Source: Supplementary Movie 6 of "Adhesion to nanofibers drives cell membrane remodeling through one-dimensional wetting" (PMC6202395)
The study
The authors infect cultured human umbilical vein endothelial cells (HUVEC) with the bacterium Neisseria meningitidis, which stays outside the cell, and study the shape of the host plasma membrane around the bacteria, and the part played in it by host actin and by type IV pili (thin retractile bacterial fibres).

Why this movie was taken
It is the drug-treated condition, in which the HUVEC were given 100 nM cytochalasin D, an inhibitor of actin polymerisation, for 20 min before infection. The cell expresses GFP-F (farnesylated GFP), a membrane marker, shown in inverted contrast, so stronger signal is darker. The bacteria carry the near-infrared protein iRFP, but only one channel can be recorded at high speed, so they are not shown; the yellow ellipse marks the position of 2 bacteria, found before recording. Live oblique illumination fluorescence imaging at 37 °C, single panel, about 0.16 s per frame for about 10 s; clock in seconds. Scale bar 2 µm.

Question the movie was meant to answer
With actin polymerisation inhibited, what does the host plasma membrane do around individual bacteria over a few seconds, if anything?

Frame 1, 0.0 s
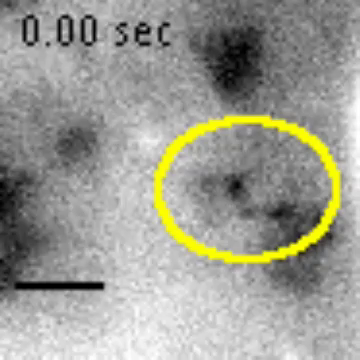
The endothelial plasma membrane is meeting two meningococci that sit on its outer surface and hold on by type IV pili. In other work, this contact gathers pilus receptors, ezrin and actin beneath the bacteria, and the membrane rises into thin protrusions between them, which help colonies resist blood flow. Two sources of force are plausible: actin filaments could push the membrane out from inside, or the membrane could adhere to pili and be shaped from outside, perhaps also pulled as they retract. Cytochalasin D blocks growth at actin barbed ends, so any remodelling that persists would argue against the need for new polymerisation, although older filaments may remain.

GFP-F is anchored in the membrane's inner leaflet, so folded or stacked membrane gives more signal per area. At the marked site, the membrane is already uneven: it has a compact focus roughly 0.4 µm across with a fainter extension beside it, and a second dense patch about 1 µm away. These are probably short protrusions or folds near the bacteria, but the bacteria themselves are unseen. Larger, blurred accumulations also lie outside the site, perhaps ruffles or internal membranes, so density alone is not specific to infection. One frame cannot show whether anything is moving.

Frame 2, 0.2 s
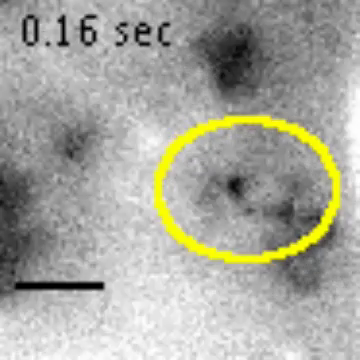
The membrane keeps its overall arrangement around the two bacteria over this first 0.16 s. The compact GFP-F focus stays in place to within about 0.05 µm, so it is probably a real fold or short protrusion that lasts longer than a single exposure. The second dense patch looks looser and less contrasted, with faint signal beside it, but GFP-F accumulations away from the marked site also change by about as much and the whole field is lighter, so I would not yet call this remodelling.

The short interval limits what stillness can mean. In other cells, actin-driven protrusions usually extend at about 0.1 to 0.2 µm/s, which would be only about 0.03 µm here and too small to resolve. Type IV pili of the related gonococcus retract at about 1 to 2 µm/s (PMC3691265), so a membrane fold pulled freely along would shift roughly 0.15 to 0.3 µm, enough to notice. The steady focus therefore gives no sign of a fast pull on that fold, but it cannot separate pilus-based shaping from residual actin.

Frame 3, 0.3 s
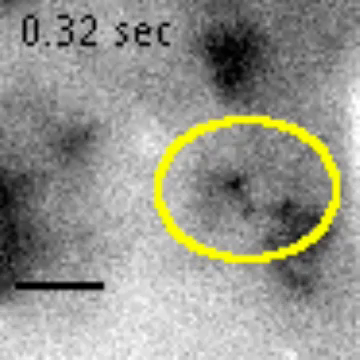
The membrane around the bacteria still keeps its main folds. The compact GFP-F focus and the small spot beside it, toward the second patch, stay within about 0.1 µm of where they were, which supports a standing protrusion or fold rather than noise. The second patch is distinct again, so its earlier loosening was probably flicker.

Membrane signal next to that patch, toward the edge of the marked site, looks denser over nearly 1 µm, but most of this is not local. The accumulations outside the site, the smooth membrane beside the folds and the bare field all darken in the same exposure, so a frame-wide change in brightness explains most of the gain. Assembling that much membrane in 0.16 s would also need flow of several µm/s, faster than actin growth. I therefore see no recruitment to the bacteria yet; only a gain that persists or travels while the rest of the field stays level would show it.

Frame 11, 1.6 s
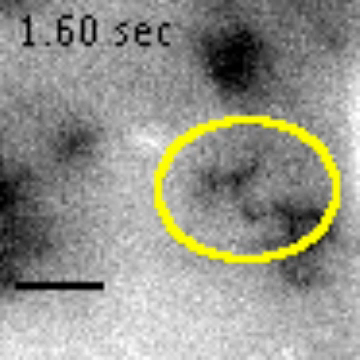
The membrane around the bacteria is now changing shape within a second despite cytochalasin D. The compact GFP-F focus stays anchored but becomes paired with a second spot by 0.8 s. A faint thin arm appears beside it at 1.1 s, remains weakly at 1.3 and 1.4 s, and is clearest at 1.6 s, when arm, focus and second spot form a thin, bent line more than 1 µm long. The arm covers about 0.5 µm within one 0.16 s interval, or roughly 3 µm/s if it grew from the point, too fast for actin polymerisation and above the usual pilus retraction speed. More likely, a flexible protrusion swings or rises into view along a path already set.

Between these folds and the second patch, the membrane leaves a rounded GFP-F-poor gap about 1 µm across, and the arm skirts its edge. In companion movies the membrane outlines meningococci in just this way, so the gap is probably one of the bacteria seen in outline. Accumulations outside the site keep their shapes better, so a focus effect is a weaker explanation. This mobility probably does not need new actin, but thermal swaying, pilus tugging and residual filaments remain possible.

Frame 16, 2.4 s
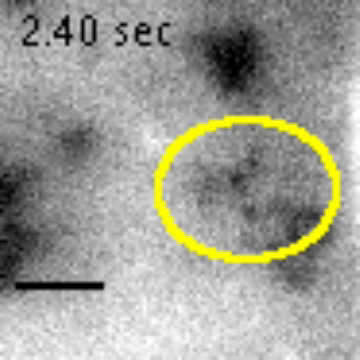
The membrane protrusion near the bacteria keeps rearranging around a fixed base, with no net growth or retraction over 0.8 s. The bent GFP-F line loses most of its outer arm by 1.8 s and resolves into two spots about 0.6 µm apart at 1.9 s. It is mainly one dense point at 2.2 s, then at 2.4 s a small spot lies about 0.6 µm from that point, in the direction of the earlier arm. Returning to nearly the same place beside the probable bacterium suggests a flexible, tethered fold moving in and out of view, probably held at its base and perhaps intermittently along its length by pili. Sustained pilus retraction should instead shift it progressively one way.

The ridges of the second patch soften without moving away. The accumulations outside the site and the bare field also lighten at 2.4 s, so a frame-wide change in brightness explains the softening, but not the protrusion's changing shape. New actin still seems unnecessary, though residual filaments could support the base.

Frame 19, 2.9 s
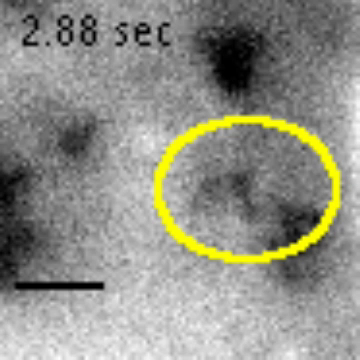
The membrane fold near the bacteria is still changing shape without advancing or withdrawing, and now on its other side. The outer spot seen at 2.4 s fades by 2.6 s, leaving the GFP-F focus as a short streak that still leans in the same direction at 2.7 s. By 2.9 s the focus is broader, and a band about 0.8 µm long joins it to the small spot lying toward the second patch. That spot was already there, so the band is more likely a low ridge between two standing points coming into view than a newly grown protrusion. Two neighbouring attachment points, perhaps held by pili, would let the membrane between them flex without new actin.

The second patch also becomes denser at 2.9 s, but so do the accumulations outside the site, so I read that gain as a shared focus or illumination change, not local recruitment. The same change could have helped reveal the band, making this weaker evidence for motion than the earlier arm.

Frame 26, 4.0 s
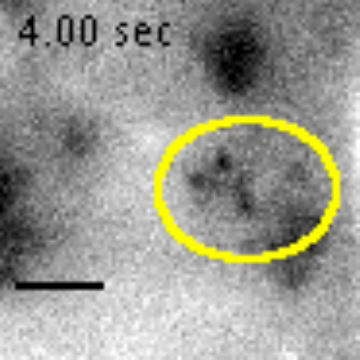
The membrane around the bacteria is making more small folds or protrusions despite cytochalasin D, on the side of the original focus away from the second patch. A compact GFP-F spot appears there between 3.2 and 3.5 s, roughly 0.6 µm from the focus, and stays within about 0.1 µm until 4.0 s. Another emerges about 0.7 µm from it by 3.8 s. Covering 0.6 µm in 0.3 s would need about 2 µm/s, too fast for actin-driven extension, so these are probably flexible protrusions turning end-on or rising beside a bacterium, perhaps then held by pili. Their steadiness suggests capture more than free swaying, but pili are not seen.

A fainter third fold shows from 3.5 s about 1.6 µm from the first, across the GFP-F-poor gap that probably marks a bacterium, so folding is not confined to one side of it. The ridge toward the second patch persists as a narrow streak along the near edge of that gap, so it is more than the brightness effect I allowed for at 2.9 s. Accumulations outside the site soften by 4.0 s as the whole field lightens, but the spots arrive one after another, which fits local movement better.

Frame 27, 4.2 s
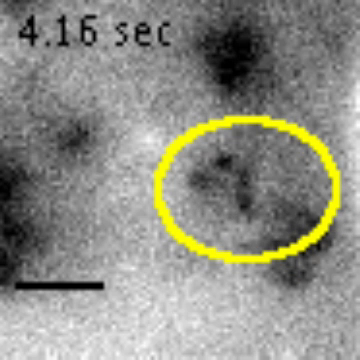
The membrane around the bacteria holds its new arrangement, with only small changes over this 0.16 s. The two recently appeared protrusions keep their positions to within about 0.1 µm. The inner one widens from a compact GFP-F point into a short streak and the outer one becomes more diffuse, as if their tips tilted while their bases stayed put, although changes this small approach the flicker. This persistence modestly favours attachment over free sway.

The original focus, faint at 4.0 s, becomes denser again, so the ridge toward the second patch now joins two dense points about 0.6 µm apart. Its far end barely moves, so the ridge has neither lengthened nor been pulled along. Existing membrane bending between two anchors, perhaps held by pili, would explain this without new actin. The second patch also gains signal, but accumulations outside the site sharpen too, so I would not count that as local recruitment.

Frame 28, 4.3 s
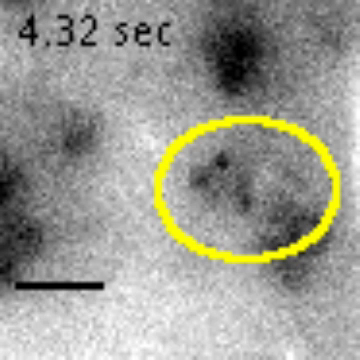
The membrane around the bacteria stays in the same arrangement, and the small changes of the last interval mostly reverse. The inner of the two recent protrusions returns from a short streak to a compact GFP-F point, while the outer one remains beside it, both within about 0.1 µm of their earlier positions. They have now lasted through several exposures, which modestly strengthens the case for tethered bases, whether held by pili or by residual actin.

The original focus loses the density it had regained at 4.2 s, and the ridge toward the second patch fades without its far end moving. That gain was therefore probably flicker or a brief tilt, and weak evidence for bending between two anchors. The second patch looks looser, but the accumulations outside the site and the bare field lighten as well, so a frame-wide change in brightness could explain it. I see no directed pull or outgrowth here.

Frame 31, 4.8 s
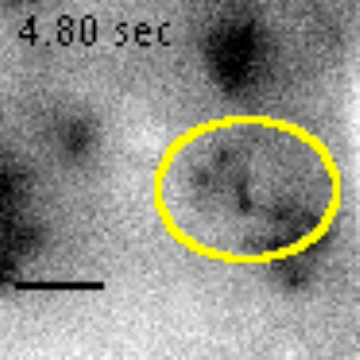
The membrane around the bacteria keeps most of its layout while neighbouring folds change in opposite ways. The ridge from the original focus toward the second patch sharpens from about 4.5 s and is a dense streak by 4.8 s, still about 0.6 µm long and with its far end fixed to within roughly 0.1 µm. I dismissed the ridge's 4.2 s gain as flicker too quickly; its return between the same ends makes repeated flexing or tilting of existing membrane more credible. Meanwhile the outer of the two recent protrusions persists, and the inner one fades and steps about 0.15 µm away from the focus between 4.3 and 4.6 s, then stops. A short step followed by a halt could be a pilus tug, or a tip leaning over.

The second patch resolves into separate ridges, with a compact GFP-F spot beyond it, just outside the marked site. Accumulations away from the bacteria also gain density as the whole field darkens, so I do not count that as local. A fixed ridge end beside a fold that steps suggests separate tethers, possibly pili, rather than one shared pull or new actin growth, but residual filaments could also hold the bases.

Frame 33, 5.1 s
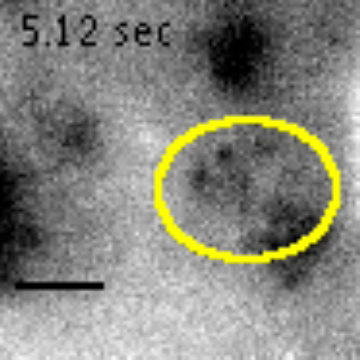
The membrane around the bacteria is losing one fold while its neighbours stand out again, a fast turnover that probably needs no new actin. The dense ridge running from the original focus toward the second patch breaks up within 0.16 s, leaving its far end as a compact GFP-F spot, and by 5.1 s that spot is almost gone too. It never slides toward another structure, so I see no directed pull; the fold probably flattened or tilted out of the illuminated layer. A pilus letting go could do this, but none is seen. This weakens my 4.8 s reading of the ridge's ends as firmly tethered.

Meanwhile the inner recent protrusion becomes dense again in its old place, and the outer one follows by 5.1 s. These recurring positions still favour anchored bases. A faint short streak also appears about 0.9 µm from the inner protrusion, but in one frame only. Accumulations outside the site blur or change outline, so focus may contribute, though a uniform shift would not easily explain such opposite changes.

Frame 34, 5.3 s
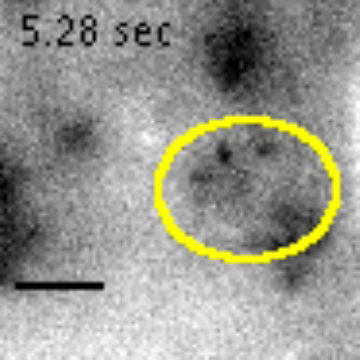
The membrane around the bacteria keeps exchanging one fold for another at fixed sites, still without directed movement. The faint streak I noted at 5.1 s as a single-frame event has persisted and condensed into a compact GFP-F spot, still about 0.9 µm from the inner protrusion, so it is probably a real fold rising or turning end-on. The inner protrusion becomes denser and lengthens to roughly 0.5 µm with its base in place, as if tilting, while the outer one fades where it stands.

Brightening and fading within 1 µm of each other fit small flexible protrusions moving independently better than a uniform focal shift. Thermal sway or intermittent tugging by pili could drive this without new actin, but the frames cannot separate them. The second patch softens, but accumulations outside the site also change density, so I would not read that as local membrane loss.

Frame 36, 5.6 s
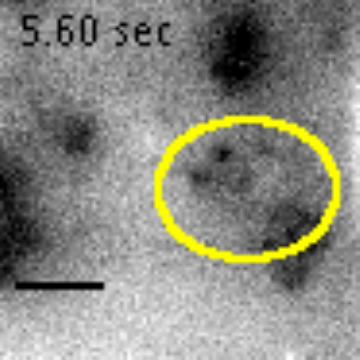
The membrane around the bacteria lets its newest fold subside while the two longer-lived protrusions stand out again in place. The GFP-F spot about 0.9 µm from the inner protrusion is still compact at 5.4 s, but by 5.6 s it has lost much of its contrast and is only a faint trace at the same place, having never slid toward either neighbour. It is therefore probably existing membrane that rose or tilted and has partly lain down again, with its site still slightly marked.

The inner protrusion shortens from its streak back to a compact point, and the outer one stands out again, both within about 0.1 µm of their earlier positions. This return favours flexible tips on anchored bases, held perhaps by pili or residual actin, over steady pulling or actin-driven growth.

The second patch and the spot just beyond it become denser and broader, but the accumulations outside the site and the bare field darken in the same exposure, so brightness explains much of that. An overall gain in signal cannot explain the fold that fades meanwhile.

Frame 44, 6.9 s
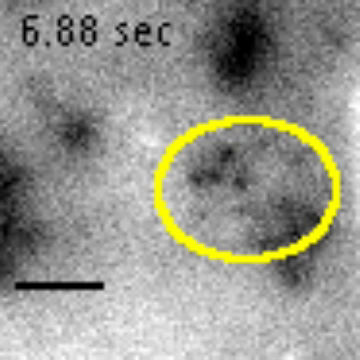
The membrane around the bacteria loses folds and rebuilds them almost in place, so sites for folding seem to outlast any single fold even with actin polymerisation inhibited. The inner protrusion's dense GFP-F point is gone by 5.8 s, returns faintly at 6.1 s and is dense again by 6.4 s, only 0.1 to 0.15 µm from where it was. The fold that subsided at 5.6 s also stands out faintly again at its old site at 6.2 to 6.4 s. The outer protrusion stays visible throughout, broadens inward, and from about 6.6 s resolves into two points about 0.4 µm apart.

A further compact spot emerges by 6.9 s about 0.7 µm from the inner protrusion, near the original focus. Another, about 1.6 µm from the inner protrusion, is faint at 6.4 s, dense at 6.7 s and nearly gone 0.16 s later, close to the faint fold seen there at 3.5 to 4.0 s. These folds now ring the GFP-F-poor gap that probably marks a bacterium, and the gap itself has crept about 0.3 µm since the start toward the large accumulation nearest the site.

The isolated accumulation drifts about 0.2 µm the same way, so part of the creep may be movement of the whole cell surface. Soft membrane repeatedly held and released by pili is a plausible cause of the turnover, but thermal sway on residual actin remains possible.

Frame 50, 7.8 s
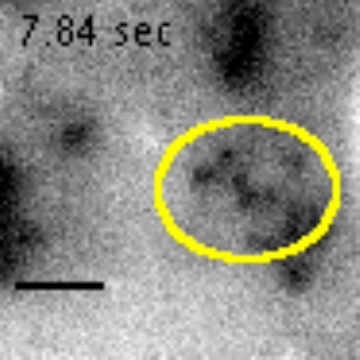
The membrane around the bacteria refolds at the site of the original focus and raises a longer ridge there than before, still with actin polymerisation inhibited. The compact GFP-F spot that emerged by 6.9 s fades and returns, is a point again at 7.4 s, becomes a line about 0.6 µm long by 7.5 s, and by 7.8 s is a bent ridge about 1 µm long reaching toward the second patch. The first elongation, roughly 0.4 µm in 0.16 s, is too fast for actin growth and more likely reflects existing membrane tilting or rising into view. The ridge then persists with its base in place, perhaps pinned along its length by pili, unlike the brief excursions elsewhere.

The inner protrusion stays put, and the outer pair draws into one short mass. The distant site about 1.6 µm away shows signal again at 7.4 and 7.8 s, so it too may be a recurring fold. Accumulations outside the site sharpen at 7.8 s, which probably exaggerates the ridge's density but not its lengthening since 7.5 s.

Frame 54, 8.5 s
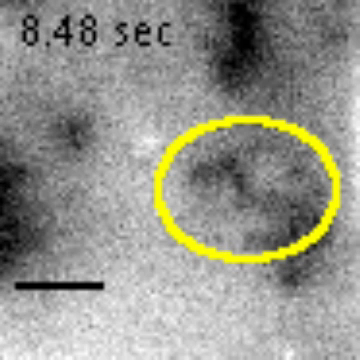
The membrane around the bacteria lets its long ridge subside in stages while other folds come and go at their old sites, still with actin polymerisation inhibited. The far end of the ridge's arm, toward the second patch, nearly disappears at 8.0 s, but the dense part next to the original focus, about 0.5 µm long, keeps its GFP-F contrast until 8.2 s and fades only by 8.5 s. Signal also returns weakly at the far end at 8.2 s. This weakens my 7.8 s suggestion that pili pinned the ridge along its whole length; a held base with a looser outer part fits better.

The distant fold is dense at 8.0 s and compact at 8.2 s close to its old place, then fades, strengthening the case for a recurring site there. The inner protrusion loses its distinct point at 8.0 s and reappears by 8.5 s, about 0.25 µm nearer the focus and joined to the ridge root. Such a shift could be bending or a pilus tug, and nothing was seen to travel in between.

The second patch and accumulations outside the site also soften after 8.2 s as the whole field lightens, so brightness contributes to the late fading.

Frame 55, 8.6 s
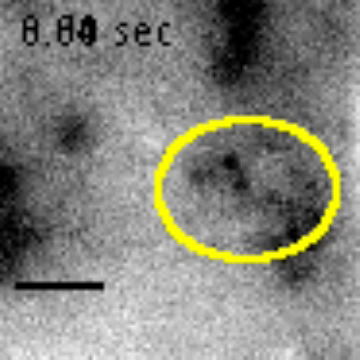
The membrane around the bacteria holds its folds in place while two of them become more distinct, still with actin polymerisation inhibited. The inner protrusion and the ridge root, joined in a blur at 8.5 s, resolve into two dense GFP-F points about 0.5 to 0.6 µm apart with a thin neck between them. Both were already there, within about 0.1 µm, so this is probably existing membrane steepening or turning end-on at two anchors, with a lower saddle between. The inner protrusion does not return to its earlier position, so its shift toward the focus was not just a one-frame flicker, but it moves no further, which argues against a continuing pilus pull.

The second patch also gains density and finer ridges, but accumulations outside the site and the bare field darken in the same exposure, so brightness contributes to these gains. The overlapping clock digits suggest blended exposures, so I would not infer a speed here.

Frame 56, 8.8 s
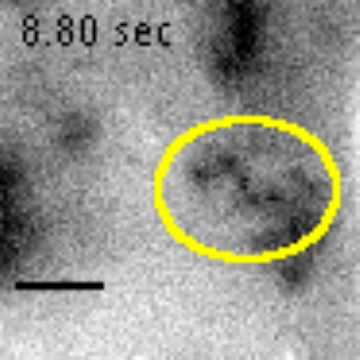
The membrane around the bacteria raises an arm again along its earlier course, from the original focus toward the second patch, with actin polymerisation still inhibited. Within one frame the ridge root thins, a GFP-F bead stands out beside it, and a short streak about 0.8 µm from the root becomes dense where a weaker spot already lay at 8.6 s. Nothing is seen to travel along the arm, and its far end was already marked, so existing membrane probably tilted or rose at several points almost at once rather than growing out from the root. The return suggests that the arm's course, as well as its root, is a preferred folding site, perhaps set by pili or a bacterium's edge; the arm does run along the rim of the GFP-F-poor gap that probably marks one.

The inner protrusion broadens and loses density while the outer one gains it, both in place. The second patch and the isolated accumulation outside the site soften as the whole field lightens, which makes the new arm's gain in density the more clearly local.

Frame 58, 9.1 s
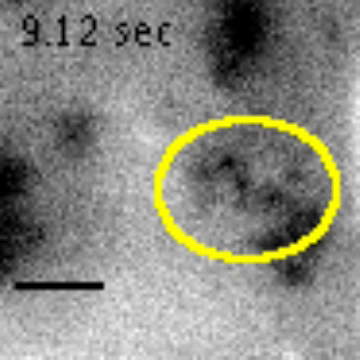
The membrane around the bacteria lets the middle of the rebuilt arm subside but keeps both of its ends, still with actin polymerisation inhibited. By 9.0 s the GFP-F bead between the ridge root and the arm's far streak fades, and the streak shortens into a compact spot that stays about 0.8 µm from the root, within roughly 0.1 µm, through 9.1 s. The 8.8 s arm may therefore have been two neighbouring folds briefly linked by a low ridge, rather than one arm along a fixed course. Neither end is drawn toward the other, so I see no sign of sustained pilus retraction, although pili could be holding both.

The inner protrusion condenses again in place beside the root, while the outer one fades to a diffuse patch, opposite changes that suggest local tilting. The second patch becomes much denser by 9.1 s, but accumulations outside the site do too, so a focus or illumination change probably contributes.

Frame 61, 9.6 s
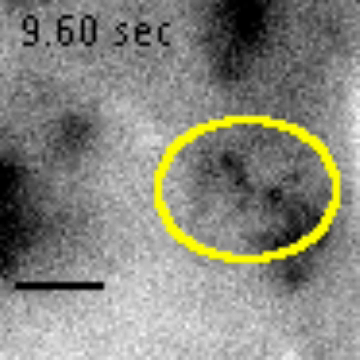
The membrane around the bacteria now keeps its main folds in place and changes mostly in how they connect, still with actin polymerisation inhibited. The inner protrusion and the ridge root, separate GFP-F points at 9.1 s, merge into one ridge about 0.9 µm long. Its free end points away from the inner protrusion until 9.4 s, then by 9.6 s leans toward the arm's far spot, a sideways swing of only 0.1 to 0.2 µm that is probably bending of existing membrane. The far spot blurs, then condenses by 9.6 s within about 0.1 µm of where it was. Having lasted since 8.8 s without being drawn to the ridge, it looks like a separate anchored fold, supporting my 9.1 s reading of two neighbouring folds.

The ridge, the far spot and the faint distant fold border the GFP-F-poor gap that probably marks a bacterium. That gap now lies about 0.4 µm from its starting place, so the bacterium and its surrounding membrane may be shifting together, slowly, although the isolated accumulation has drifted about half as far the same way. Pili could hold the folds, but residual actin could too, and no fold is drawn steadily toward another.

The second patch loosens, densifies and softens again, so I would not read that as remodelling.

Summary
The endothelial plasma membrane is being shaped around two meningococci on its outer surface, while cytochalasin D blocks actin polymerisation from barbed ends. The bacteria are not labelled here, but a rounded GFP-F-poor gap about 1 µm across, bordered by folds, probably outlines one of them. At 0.0 s the membrane carries one compact GFP-F fold and a second dense patch. It keeps remodelling: a thin arm appears at 1.1 s and is clear by 1.6 s, a band joins two standing points at 2.9 s, and new protrusions arise from 3.5 to 4.0 s. A long ridge forms by 7.8 s, fades in stages by 8.5 s, and its course partly refills at 8.8 s. At 9.6 s a ridge about 0.9 µm long lies near a separate compact fold.

Individual folds change within 0.16 to 1 s, too fast for growth by polymerisation, so existing membrane probably tilts, rises and flattens. Recurring positions suggest anchored bases, probably adhering to pili, although residual actin or a bacterium's edge could also set them. No fold slides steadily toward another, but the inner protrusion shifts by about 0.15 µm near 4.5 s and reappears 0.25 µm away by 8.5 s, which short pilus tugs could explain.

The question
With actin polymerisation inhibited, the host membrane at the bacterial site still forms, bends and loses small protrusions within seconds. The clearest evidence is the arm at 1.1 to 1.6 s, the changed fold pattern between 2.9 and 5.1 s, and the ridge of 7.5 to 8.2 s. New polymerisation therefore seems unnecessary, provided the drug worked in this cell, which the movie does not show.

Companion movies help with the cause. Around untreated wild-type bacteria the folds also rearrange within seconds, whereas around pilT bacteria, which cannot retract their pili, they stay almost fixed for 10 s: over 4 s the fold pattern keeps nearly all of its similarity with pilT, about three quarters with wild type and about two fifths here. Each is a single cell and this one is noisier, but free thermal sway alone is a weaker explanation and pilus retraction a better one. In other work, pilus-induced membrane tubes form around pilT bacteria and are longer when actin polymerisation is blocked (PMC12647851), so adhesion to pili may raise the folds and retraction may move them. This movie alone cannot show that pili act: they are unseen, residual filaments may remain, and overall brightness flickers from frame to frame.

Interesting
First, folds reappear at old sites around the probable bacterium, notably near the original focus at 0.0 and 7.8 s and on the far side of the gap at 3.5, 6.7 and 8.0 s. The membrane may keep adhesion points after a fold collapses. Moderately sure; test by imaging labelled pili and membrane together, in cytochalasin-treated cells infected with wild-type or pilT bacteria.

Second, neighbouring folds often change in opposite directions, as between 4.8 and 5.1 s. They may share a limited pool of membrane, or be pulled by different pili. Low confidence; test by correlating fold intensities in three-dimensional fast imaging while changing membrane tension osmotically.

Third, the gap creeps about 0.4 µm over the movie, and the large accumulation nearest the site moves at least 0.75 µm in the same direction, almost all after about 4 s, until the frame edge cuts it off. The isolated accumulation drifts about 0.25 µm the same way, so part may be movement of the whole cell surface. The shifts are fairly clear, their cause is not: a bacterium hauling itself along by pili and a moving ruffle or internal membrane are both possible. Test by recording bacteria and membrane simultaneously, with an endosome marker.

